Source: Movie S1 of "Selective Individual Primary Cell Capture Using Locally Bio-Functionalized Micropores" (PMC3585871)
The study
The authors make 15 µm wide pores in 10 µm thick silicon membranes, coat only the inner pore wall with DNA strands or with antibodies attached through DNA, and test how beads or living cells behave at these pores. B and T lymphocytes are similar in size and cannot be told apart by unlabelled optical microscopy.

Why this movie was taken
It follows living cells at one pore coated with anti-CD90, an antibody specific to T lymphocytes. The cells are primary mouse (C57BL/6) splenocytes, a mix of B and T lymphocytes, cultured for 24 h with concanavalin A. The suspension was added from above, and cells sediment onto the membrane. The file opens with a title slide; the filmed part is a single greyscale view by inverted transmission microscopy, with no fluorescence shown, so cell type cannot be read from the image. The large central ring is the pore; the surrounding square membrane is about 60 µm wide. Described as real time; no frame interval, clock or scale bar is given.

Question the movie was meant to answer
How do individual cells behave when they reach and enter an antibody-coated pore?

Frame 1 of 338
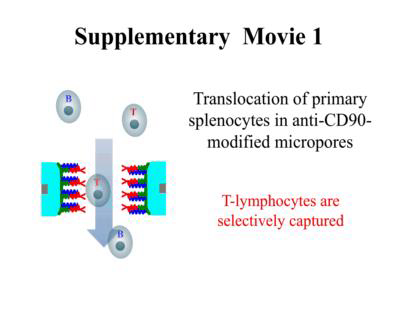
Mouse T lymphocytes carry abundant CD90 (Thy-1), a glycoprotein held in the outer membrane leaflet by a GPI lipid anchor, and resting B lymphocytes essentially lack it. That difference is what the pore is built to read. Anti-CD90 antibodies hang from the inner wall on DNA duplexes, as the diagram shows, so a T cell that touches the wall can form many antibody-CD90 bonds at once, while a B cell should find little to hold it.

Lymphocytes are known to measure roughly 6–10 µm, and concanavalin A, a T-cell mitogen, has probably begun enlarging some T cells over 24 h. Most should still fit a 15 µm pore without squeezing, so arrest would depend on wall contact and adhesion more than on blockage. The cells arrive by sinking, which needs no crawling. The experiment asks whether a cell entering the pore falls through or stays, and how quickly bonds stop it.

No living cell is visible yet: this is a title slide, with a T cell drawn inside the pore and a B cell drawn below it. Its statement that T cells are selectively captured is the authors' conclusion. The unlabelled film can show arrest or passage, but cannot by itself identify which lymphocyte did either.

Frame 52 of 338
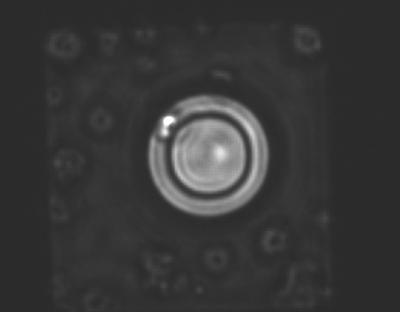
A lymphocyte-sized cell has probably just reached the edge of the antibody-coated pore as filming opens, while other splenocytes have probably already settled on the membrane around it. The paired bright spots at the rim are only about 2–3 µm each, but a shared dark surround makes one body roughly 6–7 µm across, so they are more likely the light focused by one rounded cell than separate debris. It is not yet inside, so contact with anti-CD90 is only imminent and no capture can be judged.

The faint round bodies scattered around the pore measure roughly 5–8 µm against the 60 µm membrane, which fits lymphocytes, although silicon dims them and some could be surface debris. Cells resting there touch a surface without antibody, so their staying put says nothing about CD90. Only a cell that sinks into the opening and meets the wall can form those bonds.

The off-centre bright spot inside the pore may be light focused by a cell above or below the focal plane, or the pore's own optics; one frame cannot separate these.

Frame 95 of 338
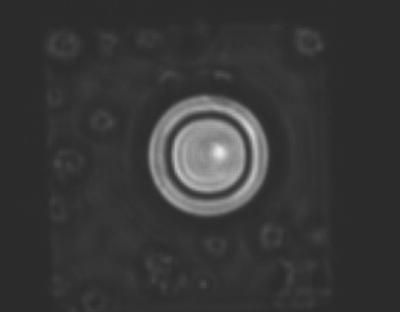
A cell has probably sunk through the pore close to the wall without being captured. The paired glints moved from the rim onto the opening and resolved into one rounded body about 5–6 µm across beside the wall. It turned from bright to dark, as a small lens does when it changes depth, then spread outward over the rim and faded. It spent only about 12 frames within the opening before leaving it clear.

Its nearness to the wall makes contact with anti-CD90 likely, but no lasting bond held it. That fits a B cell with little CD90, though a T cell making too brief or sparse a contact could also pass.

Several cells around the pore, which I had called settled, shifted toward it by roughly 1–5 µm. Their convergence from different sides suggests gentle flow drawing loosely resting cells inward rather than crawling. The bright spot inside the pore stayed fixed, which favours pore optics over a cell in transit.

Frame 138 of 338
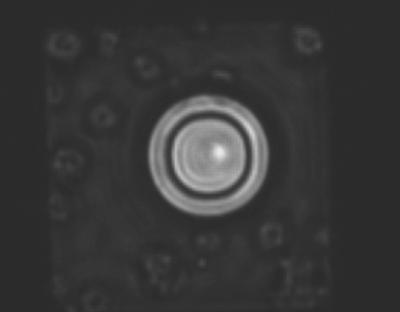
A lymphocyte-sized cell is being carried toward the pore, but none is visibly held in the opening, so there is still no capture to judge. This cell moved about 6 µm inward while its outline sharpened and then tilted, suggesting that it changed depth or rolled. On the opposite side, a tiny particle also shifted about 5 µm inward and a nearby cell about 2 µm. A particle with no motility of its own moving like this favours weak flow. If playback is truly real time, such travel within seconds is also far too fast for lymphocyte crawling.

Other cells at comparable distances barely moved, so my picture of general convergence was too broad. Those cells probably stick nonspecifically to the membrane, or sit in slower fluid; neither reveals CD90.

One compact body near the rim faded as the adjacent rim became slightly mottled. It may be sinking toward the wall, but entry is not yet visible.

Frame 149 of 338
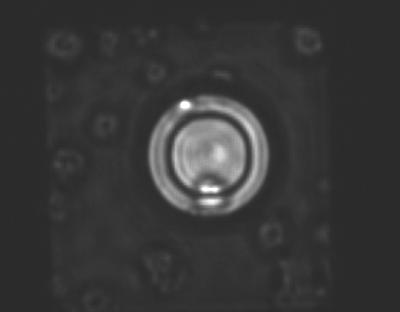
Flow through the pore has probably pulled a lymphocyte-sized cell over the rim, bringing it to the antibody-coated wall. The cell beside the opening barely moves at first, then travels about 9 µm over the last few frames, and the tiny particle behind it follows before disappearing from view. This late acceleration fits fluid converging on a small opening and speeding up as it nears it; sinking alone would not draw a cell sideways like this.

The entering cell goes from a faint pair of spots to intense paired glints at the rim, then to two bright bands straddling the wall. It is probably a single cell acting as a lens, partly mirrored or split by the edge, and the resemblance to the first passage supports that reading. Contact with anti-CD90 is now plausible, but arrest cannot be judged until the cell stays put.

A second body, only about 2–3 µm across, reaches the rim elsewhere and is more likely a fragment or an out-of-focus small cell. Two cells upstream creep inward about 2 µm while others stay stuck.

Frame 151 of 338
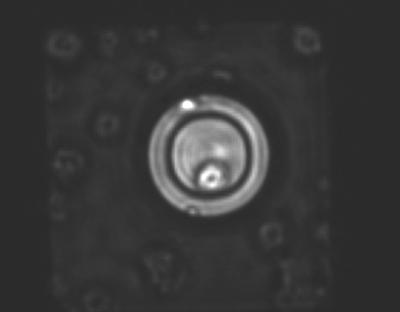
The lymphocyte-sized cell has now crossed the rim and lies inside the pore next to the wall, where CD90 on its membrane, if it has any, could begin binding the tethered antibodies. The two bands merge into one round body with a dark centre, so they were indeed two optical images of a single cell. Its bright ring is about 5–6 µm across, and the surrounding shadow suggests a slightly larger cell. It occupies only part of the 15 µm opening, so steric blockage is unlikely to stop it.

The cell is still moving, shifting about 3–4 µm inward across these frames, while its changing centre probably reflects sinking or refocusing. Capture therefore cannot be called: the earlier cell also looked round beside the wall before vanishing.

A speck now visible at the rim behind it may be the particle that followed it in. The small bright body elsewhere on the rim creeps along by less than 1 µm without entering.

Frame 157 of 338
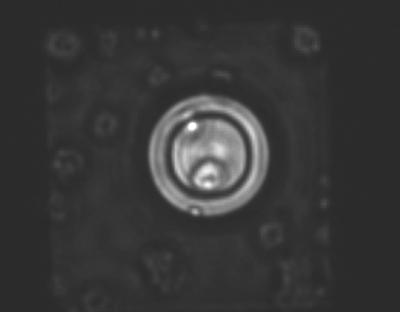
The first cell has probably slowed to a near stop against the antibody-coated wall, the first hint of adhesion in this film. It slides about 1 µm, its dark centre giving way to a lopsided bright image as it settles or rolls, and then its outline barely changes over the last three or four frames. Flow apparently continues, since another body enters and a cell upstream creeps about 1 µm inward, so something may be resisting the pull on the first cell. Multiple antibody-CD90 bonds would do that, but nonspecific sticking or slow fluid near the wall could too, and the pause is still short.

The second body drifts slowly across the rim, then a twin glint brightens inside the opening as the outer one fades. The first cell showed the same split image, so this is probably another cell focusing light, and its small bright spot was a poor measure of its size; a fragment remains possible.

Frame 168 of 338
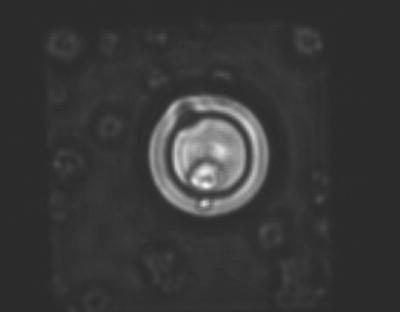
The antibody-coated pore is now handling two bodies differently: the first cell stays at the wall while the second has probably sunk past it and is leaving underneath. The second body's bright focus gives way to a dark ring about 4–5 µm across, as expected of a cell changing depth. It then swings back to the wall and becomes a dark notch that distorts the rim, much as in the first passage. Since it cannot enter silicon, this outward spread probably means it is below the membrane, carried away by flow.

The first cell shifts less than 1 µm meanwhile, although an upstream cell still creeps about 1 µm inward. That strengthens the case for adhesion, and CD90 bonds would explain it. The contrast fits a T cell and a B cell, but the second body is small and may have barely touched the wall.

Behind the held cell, the 2–3 µm particle advances about 2.5 µm across the rim without entering.

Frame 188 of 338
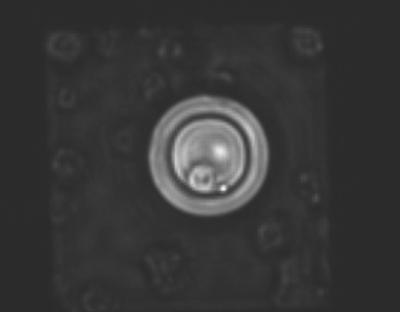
The pore now keeps one lymphocyte while letting another go. The second body's shadow spreads outward across the rim, forms two bright bands about 7 µm apart, then vanishes, leaving the rim intact. This repeats the first passage and fits a cell drifting away beneath the membrane; the width makes a fragment less likely, though defocus may enlarge it.

The first cell shifts by less than about 1 µm, whereas two cells upstream are drawn roughly 4 µm toward the pore. It therefore probably resists continuing flow, as many antibody-CD90 bonds would allow, although nonspecific adhesion remains possible. Its lopsided bright image becomes a dimmer, more even ring only in the last frame, when the whole pore refocuses, so this says nothing about rolling or release.

The 2–3 µm particle reaches the opening beside the held cell. It appears alternately inside and on the rim, probably direct and wall-reflected images of one particle. Lodging there would not indicate CD90, since it may simply be sheltered by the cell.

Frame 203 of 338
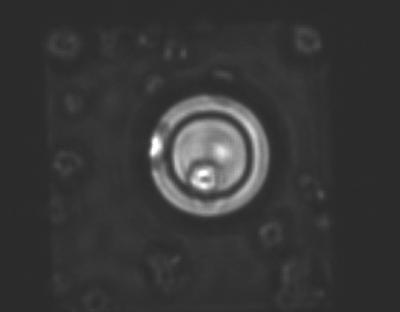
The held lymphocyte stays attached, shifting by less than about 1 µm while a neighbour passes it and a new cell is drawn in. The 2–3 µm particle did not lodge: beside the held cell its bright focus collapses to a small dark mark, then leaves a faint disturbance on the adjacent rim, the same exit sequence as the earlier passages. Transport therefore continues right next to the held cell, so slow near-wall fluid becomes a poorer explanation for its arrest than adhesion. Many CD90-antibody bonds remain the likely cause, but nonspecific sticking is not excluded.

The whole scene refocuses early on, so the held cell's brightening need not mean rolling or sinking.

Across the pore, a faint cell creeps inward, then gives an intense glint at the rim, as the first cell did before entering. It has probably reached the edge, but not yet the opening. Another cell farther out drifts about 2 µm toward the pore.

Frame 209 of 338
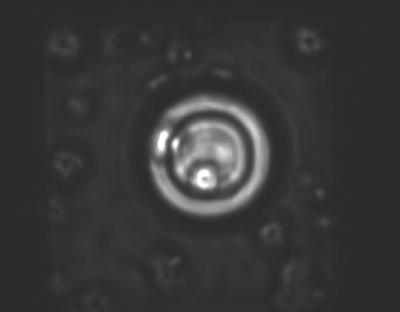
The pore is taking in another lymphocyte-sized cell while still holding the first, so it is about to run a second test on a separate stretch of antibody-coated wall. The newcomer's glint edges about 2 µm inward along the rim, then a second bright spot flares just inside the opening in the final frame. The first cell gave the same split image as it crossed, so this is probably one cell straddling the edge, its light divided by the wall. CD90 contact is now becoming possible, but neither binding nor passage can be judged.

The held cell does not measurably move, although two cells outside the pore creep about 1 µm toward it, consistent with continued weak inflow. Its change to a more symmetrical ring coincides with a refocus of the whole pore, so it is not evidence of rolling or spreading. Beside it, the faint rim disturbance left by the small particle disappears, supporting that particle's exit.

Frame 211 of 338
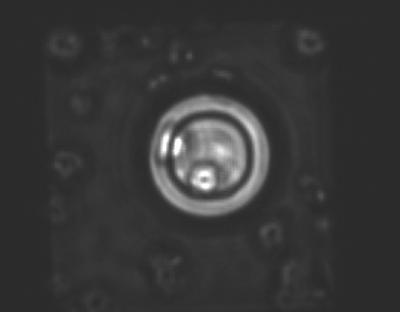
The second lymphocyte-sized cell is probably passing over the rim into the pore, bringing more of its membrane within reach of the wall antibodies. Its inner glint lengthens from about 2 to 4 µm while the outer glint narrows and edges inward by less than 1 µm, until the two are nearly matched bands. The first cell looked the same just before its images merged into one round body, which supports reading this as one cell and not two.

CD90, if present, could now begin to bind. GPI-anchored proteins generally diffuse within the membrane, so bonds could build up in the contact patch if the cell lingers, but binding cannot be judged yet.

The held cell stays in place, its centre about 9 µm from the newcomer's inner glint, so it does not block this entry and leaves that stretch of wall free. Slight refocusing changes the whole pore, so small changes in its ring are not evidence of rolling or spreading.

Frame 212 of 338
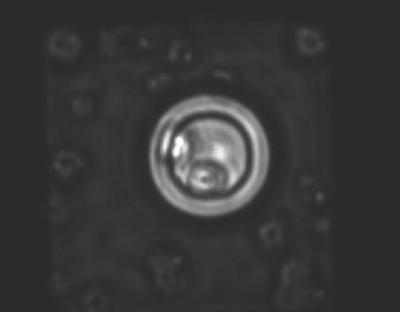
A further body is probably passing over or under the held lymphocyte, while the second cell continues into the pore. The held cell's bright 5–6 µm ring dims within one frame and a darker, lopsided outline about 8–9 µm wide sharpens on its lumen side, where a faint shadow was already present. The ring's dark centre moves by less than 1 µm, so the cell has not slid along the wall. The rim and the cells outside barely change, so refocusing explains this poorly.

A third, lymphocyte-sized body overlapping the held cell at another depth would produce both the dimming and the wide outline. A brief tilt of the cell on its CD90-antibody bonds, or loss of some of them, is possible too. One frame cannot tell these apart.

The newcomer's outer image thins and dims as its inner one broadens by about 1 µm into the opening, supporting a single cell crossing the edge. It is touching or very near the coated wall, but has not yet been tested for arrest.

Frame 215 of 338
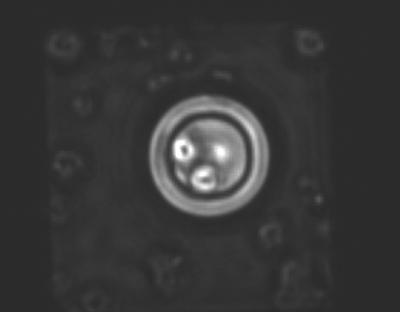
The second lymphocyte-sized cell has now come fully off the rim into the pore, where it can touch the anti-CD90 wall. Its outer image fades while the inner one rounds into a ring about 4–5 µm across with a dark centre, just as the first cell did on entry. It shifts only about 1 µm inward. That slowing may be the start of binding, but over so few frames it is not yet arrest.

The first cell is still held. Its ring is bright again in the same place, so loss of its bonds now looks unlikely. The dark shadow remains beside it for two more frames and then fades, while the rim shows no matching focus change. That supports a third body beside or beneath the held cell more than a disturbance of the cell itself, although no entry of such a body was seen.

The ring centres are about 7–8 µm apart, so the cells may nearly touch. If the newcomer stays, cell–cell sticking, which residual concanavalin A could promote, must be considered alongside CD90 bonds.

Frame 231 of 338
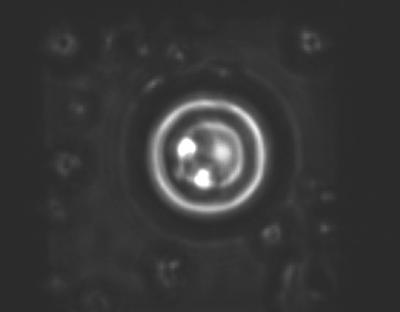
The pore now seems to hold two lymphocytes while a third lymphocyte-sized body leaves past them. The second cell, like the first, moves by less than about 1 µm, so it has probably arrested too. Many antibody-CD90 bonds on each cell could do this, which would fit two T cells, but their images lie only 7–8 µm apart, so cell–cell or nonspecific sticking could contribute to holding the second.

Meanwhile a round shadow about 6–7 µm across darkens in the middle of the opening, dims its bright spot, travels about 4 µm toward the free wall in some four frames, and fades out across the rim. This resembles the dark final stage of the earlier exits and suggests a cell leaving below, unbound. It may be the body that darkened the held cell's side shortly before. Its entry and any wall contact are not seen, and it could have drifted beneath the pore, so it need not be CD90-negative.

Refocusing turns both rings into bright spots together in the last frame, suggesting similar depths and not a cellular response. Outside cells barely move and one tiny particle drifts about 2 µm outward, so steady inflow is less certain here.

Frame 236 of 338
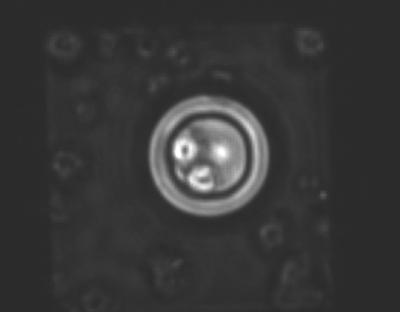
The pore keeps both lymphocytes, and nothing visibly enters or leaves over these few frames. Each cell's centre stays within about 1 µm, so the second arrest is holding, though for only a short time. The two bright spots open into rings together as the whole pore refocuses, so this is not spreading or activation. The first cell's image is lopsided, with a gap in its ring, while the newcomer's ring is closed, perhaps because the two sit at slightly different tilts or depths.

The inner disc, about 16 µm wide, matches the real opening, and both cells lie against its edge. That supports direct contact with the anti-CD90 wall, where many bonds could hold each cell, although nonspecific or cell–cell sticking remains possible. The broader ring around it, about 25 µm wide, exceeds the opening and is therefore probably largely wall-reflected or defocused light; a cell appearing there is near the edge or outside the focal plane, not inside the silicon.

A small body between the cells could be a trapped fragment or a reflection.

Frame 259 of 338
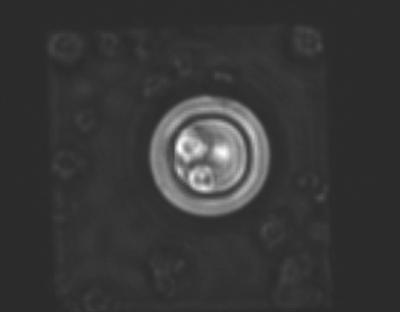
Both lymphocytes remain in the pore, but the second to arrive has probably pivoted or shifted on its attachment. Its small ring broadens to about 6–7 µm, then its centre moves roughly 1–1.5 µm toward the open lumen and away from the first cell, mostly in the later frames, while the wall-side edge stays put. The first cell and the pore's bright spot hardly shift, so refocusing may explain the broader rings but not this displacement. A cell anchored on one side by CD90-antibody bonds could swing this way, since neither the DNA linkers nor the membrane is rigid. Partial loss of bonds, contact spreading or another cell overlapping it cannot be excluded.

The first cell has stayed within about 1 µm, which strengthens the case for its arrest, and its gapped ring closing is probably refocusing. The small flecked body between them persists at the wall, still either a fragment or a reflection.

Outside, one cell creeps about 1.5 µm toward the pore and another drifts mostly sideways, so any inflow is weak and a poor test of bond strength.

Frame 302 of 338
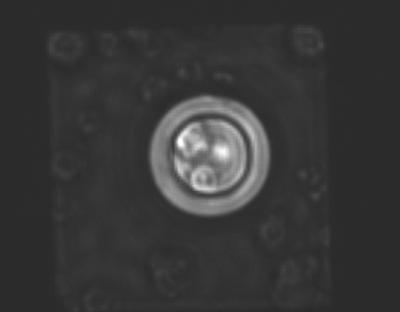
Both lymphocytes stay captured for the whole interval, and their persistence is now the strongest evidence that they are bound and not merely slowed. The first cell stays within about 0.5 µm, and the second has now been held for more than 80 frames, against roughly a dozen frames in the opening for the earlier bodies that passed. Many antibody–CD90 bonds could produce this, because the others hold while any single bond breaks and re-forms. Nonspecific or cell–cell sticking remains possible.

The second cell's shift toward the lumen continues by up to about 1 µm early in the interval and then stops, so it has probably settled into a new position without detaching. Toward the end its ring breaks up, brighter on the wall side and uneven toward the lumen. Focus changes slightly too, so this may be a small roll, not release.

Neither cell visibly flattens along the wall. Crosslinking CD90 with antibody gives mouse T cells a receptor-like signal in other work (PMC6265317), but no response shows here.

Outside, two cells creep 1–2 µm toward the pore; none enters, so the wall gets no new test.

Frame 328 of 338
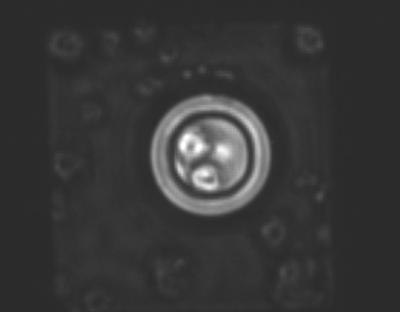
Both lymphocytes remain captured against the anti-CD90 wall, each centre staying within about 1 µm while the focus sweeps one way and then back past its starting point. The second cell's broken outline returns as a compact ring in the place it had settled, so the small roll I suggested at frame 302 was most likely a focus effect. The first cell's image also changes with focus and becomes lopsided again, perhaps because it sits tilted or at a slightly different depth.

Such steadiness fits many antibody–CD90 bonds sharing the load on each cell, and two T cells remain the likeliest reading. Nonspecific or cell–cell adhesion is still possible, and neither cell visibly spreads or crawls.

Outside, one small cell probably drifts about 3–4 µm toward the pore, while others barely move or shift sideways. Some inward transport therefore seems to continue, but nothing enters, so the free stretch of wall gets no new test.

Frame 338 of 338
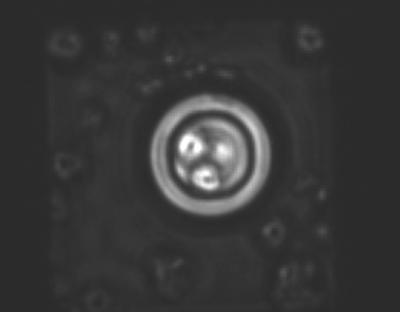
The two lymphocytes end the film still captured in the pore. Each centre stays within about 0.5 µm, and their slightly brighter, more compact rings change along with the pore's own optics, so this is a small refocus and not spreading or release. Just outside, one small cell creeps about 1 µm toward the pore while most others stay put, so any remaining inflow is weak and these last frames add persistence more than a test of bond strength.

Across the film, bodies that enter either leave the opening within about a dozen frames or stop close to where they entered and remain. The stopped cells fill only part of the opening, so adhesion explains their arrest better than blockage. Many antibody–CD90 bonds on T cells are the likeliest cause, and passing cells could be CD90-poor B cells or T cells with too little contact. In the authors' companion film of a pore coated with DNA alone, every body that entered left again, which argues against sticking to the DNA-coated wall by itself. Cell identity, nonspecific sticking to antibody, and cell–cell sticking would still need fluorescent labelling and a pore carrying an irrelevant antibody to settle.

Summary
The pore sorts lymphocytes by adhesion. Weak inflow, probably with sinking, brings cells over the rim, where T-cell CD90 can bind antibodies on the wall. Cells with little CD90 should find few bonds and pass. With no clock, times are frame numbers.

One cell was at the edge as filming began at 52, was inside the opening for about 12 frames and was gone by about 84. A lymphocyte-sized cell crossed the rim at 149–151, slowed against the wall by 157, crept about 1 µm more by 180, and was still there at 338. A second body entered near 157, left the opening by about 170 and was gone by about 183. A 2–3 µm particle left by 203.

Another cell reached the rim at 203, straddled it at 209–212, came inside by 215 and stayed to the end, apart from a lasting shift of roughly 1–1.5 µm toward the lumen between about 250 and 270. A third unbound, lymphocyte-sized body, perhaps first seen beside the first held cell at 212–214, crossed the open lumen at 218–222 and was gone by 228. Both held cells left much of the 15 µm opening free, so adhesion explains their arrest better than blockage. Many ring and brightness changes followed refocusing and do not show cell responses.

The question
The movie answers this partly. Cells are drawn to the rim, cross it close to the wall, and then either leave within about a dozen frames or stop near where they entered. Arrest is clear: the first cell is inside at 151 and still held at 338, and the second from about 215 to 338. Exit below is inferred from a bright body turning dark and spreading outward over the rim. The companion film of a DNA-only pore shows similar sequences, and there at least four bodies enter and all leave, which supports the inference.

Two T cells held by many CD90–antibody bonds is the likeliest reading. The DNA-only pore argues against sticking to the DNA coating, but it is one pore without antibody, so nonspecific sticking to antibody and cell–cell sticking are not excluded. The film cannot show cell type, and the title slide's claim of selectivity is not evidence.

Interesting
1. The first cell nearly stopped within about six frames of entering, after sliding about 1 µm, then crept about 1 µm further over the next 20 or so. Abundant, mobile CD90 may recruit bonds quickly and then consolidate them. Confidence is moderate for fast arrest and low for the mechanism. Enzymatic release of GPI-anchored proteins (PI-PLC), soluble anti-CD90 or graded antibody density, filmed with a clock, would test it.

2. Neither held cell visibly flattened or crawled. CD90 lacks a cytoplasmic tail, so binding may hold a cell without strongly engaging its cytoskeleton, although CD90 crosslinking can signal in mouse T cells (PMC6265317). Confidence is low, since the film is short and views the contact from above. Calcium and actin imaging over longer times, compared with anti-CD3 pores, would test it.

3. The second cell stopped 7–8 µm from the first, despite free wall elsewhere. The first may help catch it, perhaps through residual concanavalin A, or each may simply have stopped beside its own entry point. The second cell's later shift was away from the first, which gives no sign of the pair drawing together. Confidence is low with one pair. Mapping arrest sites in many pores, with and without methyl-α-mannoside to remove the lectin, would separate these.

